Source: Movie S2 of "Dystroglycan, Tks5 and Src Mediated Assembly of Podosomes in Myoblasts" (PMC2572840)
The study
The authors examine how cultured mouse myoblasts (H-2Kb-tsA58 line, "H2k") adhere and spread, which adhesion structures they make, and what part the adhesion receptor dystroglycan and its binding partners play in them.

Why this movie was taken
It is one of three live recordings used to look at actin behaviour in living myoblasts, alongside stainings of fixed cells. The cells transiently express GFP-actin (grey; brighter means more actin or thicker cell) on glass-bottom dishes and are stimulated with the phorbol ester PDBu, which activates PKC. Single panel, single channel, widefield-type fluorescence with a 63x objective; which of the two microscopes in the methods was used is not stated. One frame every 30 s; the file has 234 frames but only about 52 distinct ones, so roughly 25 min if none were skipped. No clock is printed, and the time of PDBu addition relative to the first frame is not given. Scale bar 15 (unit not printed, presumably µm).

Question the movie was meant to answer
How is actin distributed in myoblasts exposed to PDBu, and how does this change over time and from place to place in the cell?

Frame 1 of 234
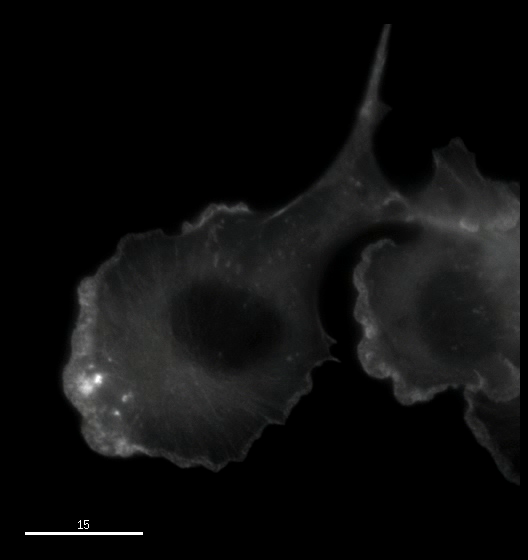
These myoblasts, muscle precursors that crawl and later fuse into fibres, spread by polymerising branched actin against the membrane at their edges, while filament bundles and adhesions transmit tension to the glass. GFP-actin joins the cell's own actin pool, so signal rises where filaments are dense, but also where the cell is thick or folded. PDBu mimics diacylglycerol and holds PKC active. In smooth muscle cells, phorbol esters dissolve stress fibres and induce podosomes, adhesions with a dense actin core; the movie can test whether myoblast actin reorganises in a similar way, and where.

The central cell is well spread and already polarised. Its actin is concentrated in a lamellipodial band, roughly 2–3 µm deep, along the margin opposite a long, tapering process that is probably a retraction tail or a remaining attachment. Within and just behind that band sit a few intense actin foci, which could be early podosomes, ruffle folds or actin on endocytic vesicles; their lifetime and movement should help separate these. Fine, roughly radial filaments cross the cell body, without thick stress fibres, and the nucleus excludes most of the actin. The neighbour also has an actin-rich, scalloped edge. PKC may already be active, since the time of PDBu addition is unknown.

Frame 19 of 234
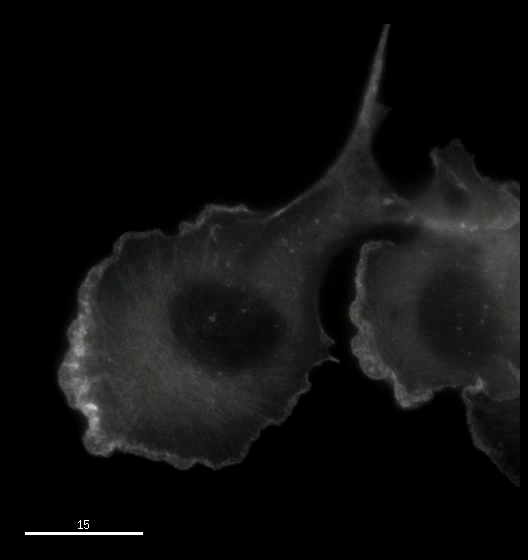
The myoblast is turning over actin at its front faster than it is gaining ground. In about 1 min, the intense foci in and behind the lamellipodium shrink and disappear, most of the loss coming in the first 30 s. The band breaks up into a row of brighter patches, while the edge advances by only about 0.5 µm at its furthest point. Much of the new polymer is therefore probably going into ruffling or rearward flow rather than protrusion, though flow itself cannot be tracked here.

The foci are disassembling quickly, but this does not date them, because their start was not recorded. Ruffle folds, actin on endocytic vesicles and dissolving podosomes all remain possible; in a companion recording of the same cell line under PDBu, a changing cluster of similar bright foci lasts several minutes near the edge, and its authors describe peripheral podosomes. The neighbour's margin also remodels and advances nearly 1 µm, its scalloped upper part straightening. The tapering process keeps its outline, and the cell body forms no thick stress fibres. A few faint puncta now appear within the nuclear outline of both cells; they could be new actin assembly or a slight change of focus.

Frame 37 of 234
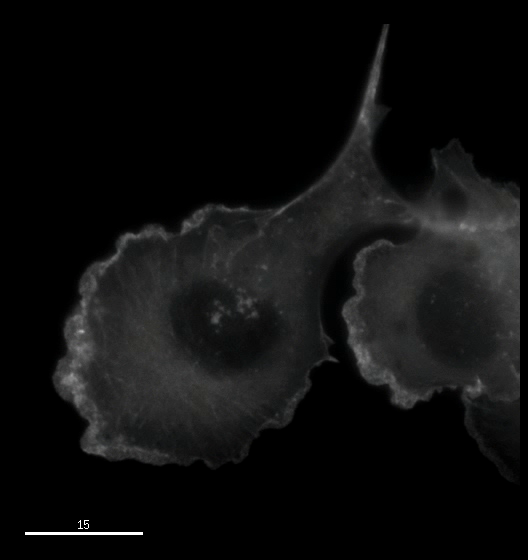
The myoblast is assembling a cluster of actin-rich puncta within the outline of its nucleus, well away from the lamellipodium. One small group, already present, stays in place and enlarges. A second appears beside it within about 30 s, and both brighten over the next 30 s, giving a patch roughly 6 µm across of dots around 0.5 µm wide, near the lower end of the 0.5–1 µm range given for podosomes (PMC5765046). Local actin nucleation on the ventral membrane beneath the nucleus would fit, making nascent podosomes downstream of PKC the leading guess. Dorsal actin or clustered vesicles remain possible, because widefield imaging cannot place the dots in depth and no podosome marker is present. A change of focus alone is unlikely, since these puncta grow while those over the neighbour's nucleus fade.

At the front, the bright patches keep turning over as rounded lobes push out by about 0.5 µm; the neighbour's edge also advances nearly 1 µm. The tapering process, whose far end lies outside the field, keeps its shape, so the cell has not visibly translocated.

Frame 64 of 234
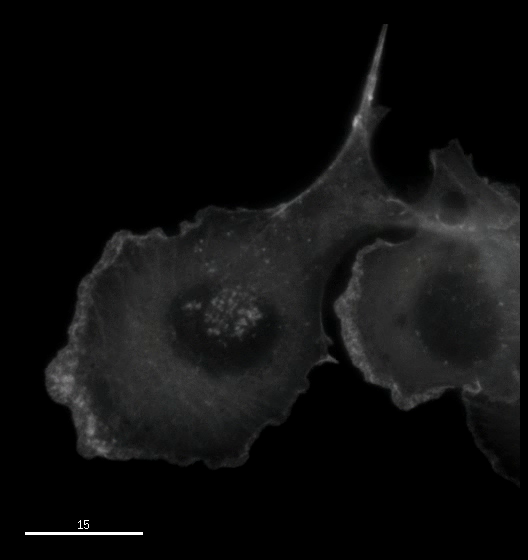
The myoblast keeps adding actin-rich puncta to the cluster within its nuclear outline. Over about 1.5 min the two groups merge into one roughly round field, about 7 µm across, as new dots fill the gap and extend its lower side. A lone punctum near the nuclear rim becomes a small satellite group. Individual dots stay of similar size, so growth is mainly by repeated local nucleation, as expected for a podosome cluster. The field has now persisted for over 2 min, which also favours that reading over brief endocytic actin, although only a minority of dots can be matched from one time point to the next, so single-dot lifetimes and depth remain unresolved. More scattered puncta now appear outside the nuclear outline, toward the tapering process.

The lamellipodium behaves differently: one lobe advances about 1 µm and gathers actin, while the band above it becomes narrower and smoother. Actin also condenses into foci along the tapering process, and these creep toward the cell body at roughly 0.5–1 µm/min, as rearward flow or early tail retraction would produce. The neighbour's edge advances about 1 µm without building a comparable cluster, so the response, if PDBu-driven, differs between cells.

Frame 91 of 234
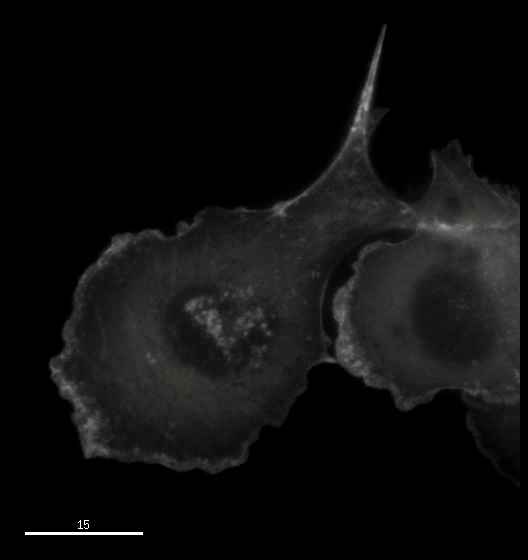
The myoblast is now both building and dismantling puncta, so its cluster spreads outward while its middle empties. In about the first 30 s, the satellite near the nuclear rim enlarges and joins the field as new dots form along its lower side. Over the next minute the interior thins, leaving two dense arms and a looser scatter reaching past the nuclear outline, about 11 µm across overall. Assembly at the margin with loss inside resembles the way podosome clusters develop into rings in cultured osteoclasts (PMC1779809). It supports the podosome reading, although dots may also move, and depth remains unresolved. Many scattered puncta toward the tapering process have disappeared, so isolated sites seem less stable than clustered ones.

The lamellipodium's actin-rich lobe collapses by a little over 1 µm while the margin just above it holds its position, so protrusion is local and transient. The lower part of the neighbour's edge pushes out about 1.5 µm, mostly in the last minute, and appears to reach the central cell's side spike; it still builds no comparable cluster.

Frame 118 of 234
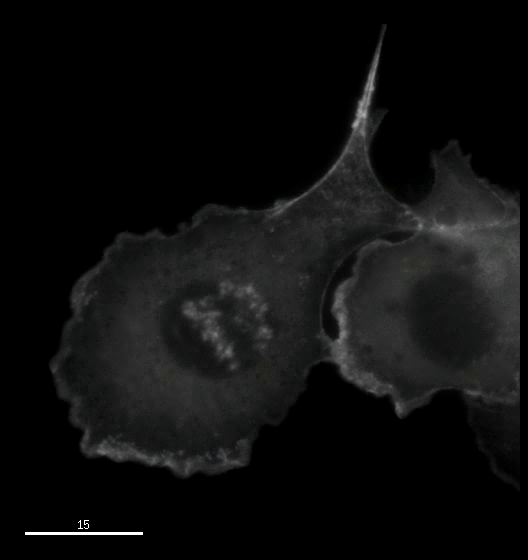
The myoblast is consolidating its puncta, probably podosomes, into a ring-like array rather than enlarging it. Over about 1.5 min, the scatter on the side facing the neighbour condenses into a nearly continuous arc, and the opposite arm extends by roughly 1–1.5 µm, while the middle stays sparse and the total span remains near 11 µm. Continued assembly along the arms with loss between them would explain this; dots sliding together would look similar, and a slight loss of focus may help merge neighbouring dots. A small pair of puncta outside the nuclear outline fades within 30–60 s, again suggesting that isolated sites are less stable than clustered ones.

The lamellipodium redistributes its actin: patches along the front's side thin out as the adjoining lower margin builds a band 2–3 µm deep. That margin advances less than 1 µm, so ruffling or rearward flow probably absorbs much of the polymer. In the tapering process, the actin-rich shaft starts to withdraw from the far end, by about 1 µm, which suggests a retracting tail. The neighbour's contact with the side spike broadens and closes part of the gap; it still builds no comparable cluster.

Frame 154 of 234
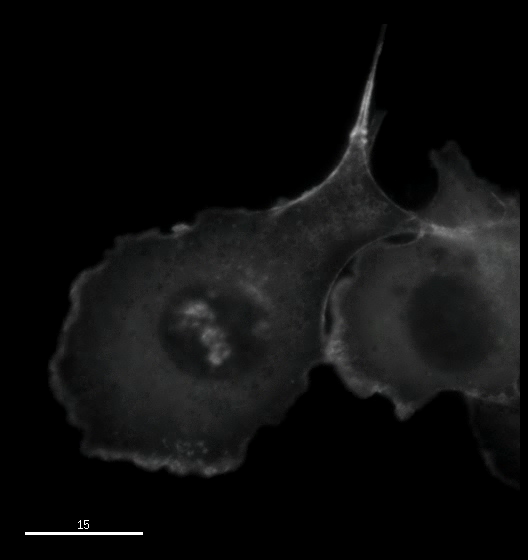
The myoblast is dismantling half of its ring-like array while keeping the other half, so the ring is only a passing stage. Over about 2 min, the arc facing the neighbour thins, breaks into two loose patches and is nearly gone, while the opposite arm shortens and condenses into two thick clumps in which single dots are hard to resolve. Some blurring is focus, but that alone would not remove one arc and spare the other. Turnover therefore seems to be set locally within the array, probably by the balance of actin nucleation and depolymerisation; the podosome reading still holds but is unproven.

At the lower margin, the lamellipodial band narrows and small puncta appear up to about 3 µm behind it, then partly fade; they could be ruffle remnants, endocytic actin or short-lived podosomes. At the opposite end, the tapering process behaves as a retracting tail: its actin-rich shaft withdraws nearly 3 µm toward the cell body, leaving a thin, dim strand. The nucleus has meanwhile begun to shift toward the front. The neighbour closes most of the gap between the cells, and its edge actin dims, which could mean contact inhibition of protrusion, though defocus contributes.

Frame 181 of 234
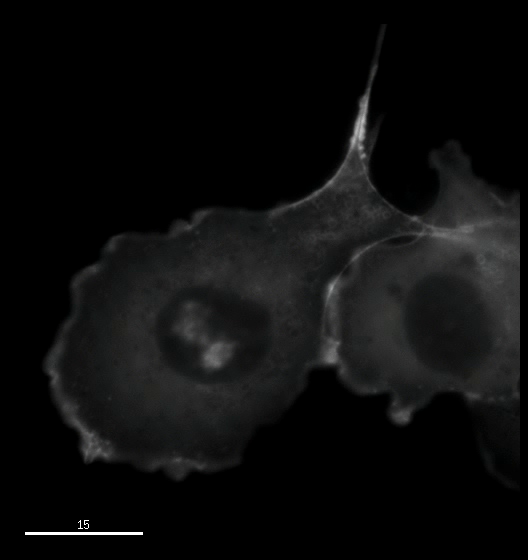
The myoblast is shrinking its central array while building actin elsewhere. Over about 1.5 min, the last traces of the arc facing the neighbour disappear, and the remaining arm separates into two unequal parts: the upper patch dims and becomes diffuse, while the lower looks like one bright mass about 4 µm across. Disassembly with local coalescence could explain this, but the image is now near its poorest focus, so the apparent compaction and the loss of single dots may be largely blur; the disappearance of the arc is not.

At the lower margin, most of the puncta fade within about 30 s, favouring short-lived structures. In the second half, the adjacent corner of the front gathers a meshwork of foci and short strands, probably a ruffle or new podosomes; the edge there barely advances overall. In the tail, the actin-rich shaft withdraws a further 2 µm or so toward the cell body and piles up as beads at its base, as expected if actomyosin contraction or loss of adhesion lets the rear retract.

The neighbour's contact brightens as the gap closes, so its dimming was temporary; a forming cell–cell adhesion or overlapping ruffles could explain it, and contact inhibition is less secure.

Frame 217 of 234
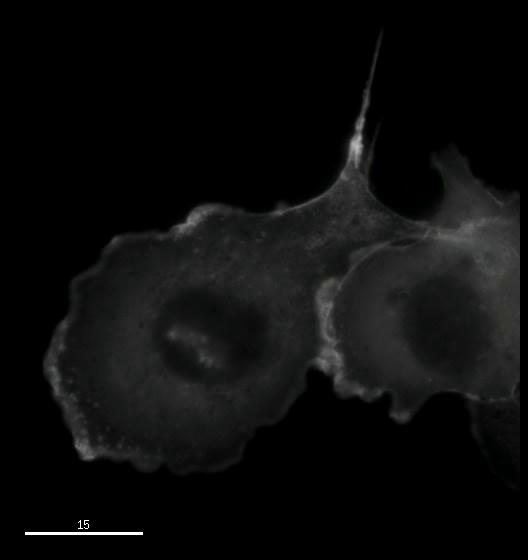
The myoblast is losing its central array while actin assembly continues at its edges. Over about 2 min, the two remaining patches first hold their intensity, then dim mostly in the last minute to a thin, beaded strip about 7 µm long. The strip dims more than the cytoplasm does, so bleaching does not account for it; net depolymerisation, probably with little new nucleation, would. An array that grows, opens and disperses still suits podosomes, without proving them. The lower patch proves granular once focus sharpens, so it was never clearly a solid mass.

At the front, the corner meshwork spreads along the lower margin, then disperses there, leaving foci up to about 3 µm behind the side edge. This favours a ruffle, though brief podosomes remain possible. Nearer the process, a new actin-rich lobe forms and advances nearly 1 µm before slipping back. The tail keeps retracting: its shaft withdraws another 2–3 µm, its broad base recedes about 1 µm, and the beads condense into one dense focus below a thin strand.

The contact with the neighbour widens into a folded band 2–3 µm across, suggesting overlapping ruffles and further weakening contact inhibition.

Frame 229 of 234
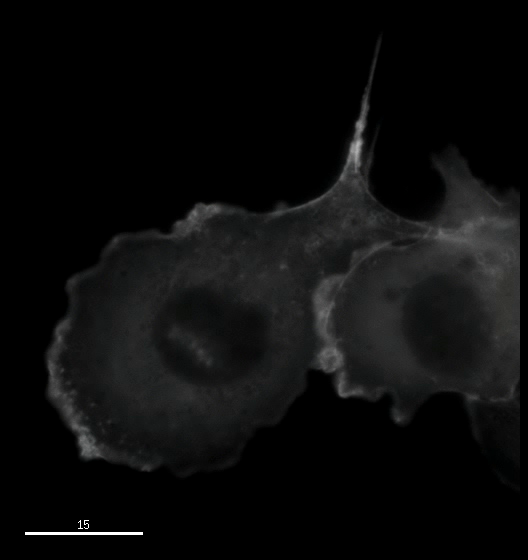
The myoblast is dismantling the last of its central array, probably by net actin depolymerisation with little replacement. In about 30 s, the lower patch loses its clumps and the strip narrows to a dim row of beads, still about 7 µm long. It thins in place over this short interval, giving no sign that intact puncta are carried to the margin.

Meanwhile, the front keeps assembling actin with little protrusion. Its lower corner rebuilds a broader meshwork while the edge around it moves by no more than about 0.5 µm, partly backward, which favours ruffling there. Some foci behind the lower margin fade, but several behind the side edge remain, so brief podosomes are not excluded. The lobe toward the process stops advancing and folds into strands. The dense focus stays at the base of the retracting tail while the strand beyond it dims further.

At the contact with the neighbour, actin tightens into a rounded, bright-rimmed structure about 3 µm across, perhaps a circular ruffle or forming macropinocytic cup, although no uptake is seen.

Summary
Myoblasts share a pool of actin between edge protrusion, tension-bearing bundles and adhesions, and PDBu, by holding PKC active, can shift that balance. At the start the central cell concentrates actin in a ruffling lamellipodium, with fine radial filaments in its body. From about 1–2 min it assembles puncta roughly 0.5 µm wide within the nuclear outline. They multiply into a field about 7 µm across by 3.5 min, which spreads and opens into a ring-like array about 11 µm across at 5–6.5 min. The arc facing the neighbour is lost by 8.5–10 min, and the remaining arm dims to a beaded strip by 12–12.5 min. This course suits podosomes, through local nucleation followed by net depolymerisation, but does not prove them. Lamellipodial patches turn over throughout, while the side edge gains only about 2 µm. The nucleus also shifts toward the front by about 2–4 µm and the tail retracts, so the cell creeps forward slowly. The neighbour closes most of the gap, and a folded, actin-rich contact forms. The file holds 26 distinct images, so at 30 s each it covers about 12.5 min if none were skipped; times start at the first frame, not at PDBu addition.

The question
The movie answers this partly. Actin occupies three zones: a persistent, rapidly remodelling edge (all frames), a transient punctate array within the nuclear outline, and the tapering tail, whose actin brightens and then moves toward the cell body. The array is growing at frame 37, ring-like at 118, reduced to two patches at 181 and nearly gone at 229. Thick stress fibres never form, and the fine radial filaments of frame 1 become hard to see by frame 118, though focus contributes. The neighbour builds no comparable array, so the response varies between cells. The two companion recordings of this cell line under PDBu also show transient clusters of actin puncta, near the nucleus in both and at the edge in one; the authors call these podosomes, at the periphery or beneath the nucleus, which supports the same reading here. Without a recording known to precede PDBu, an untreated control, depth information or an adhesion marker, the movie itself cannot show that PDBu causes the array or that its dots are podosomes. It says nothing directly about dystroglycan.

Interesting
The array forms largely within the nuclear outline. The nucleus might favour podosomes beneath it, by pressing on the ventral membrane or excluding competing filaments. The location is clear in projection; the depth and mechanism are guesses. TIRF or confocal imaging with cortactin and vinculin would test depth and identity; displacing the nucleus would test its role.

The array empties from the middle, then loses one arm a few minutes before the other, all within about 11 min; podosome rosettes formed de novo in Src-transformed fibroblasts last far longer, with a median of about 200 min (PMC5765046). Turnover may be controlled locally, perhaps by dot age, tension or the approaching neighbour. I am fairly sure of the asymmetry, not its cause. Faster single-dot tracking, actin photobleaching and comparison with isolated cells would separate these.

The tapering process behaves as a retracting tail: from about 5 min its actin-rich shaft withdraws roughly 8 µm at a little over 1 µm/min, leaving a thin strand, while beads condense into a dense focus and the broad base recedes about 3 µm. This could be actomyosin-driven retraction or passive collapse around weakening adhesions. I am confident of the retraction, much less of contraction. Myosin II and paxillin imaging, with blebbistatin, would test it.

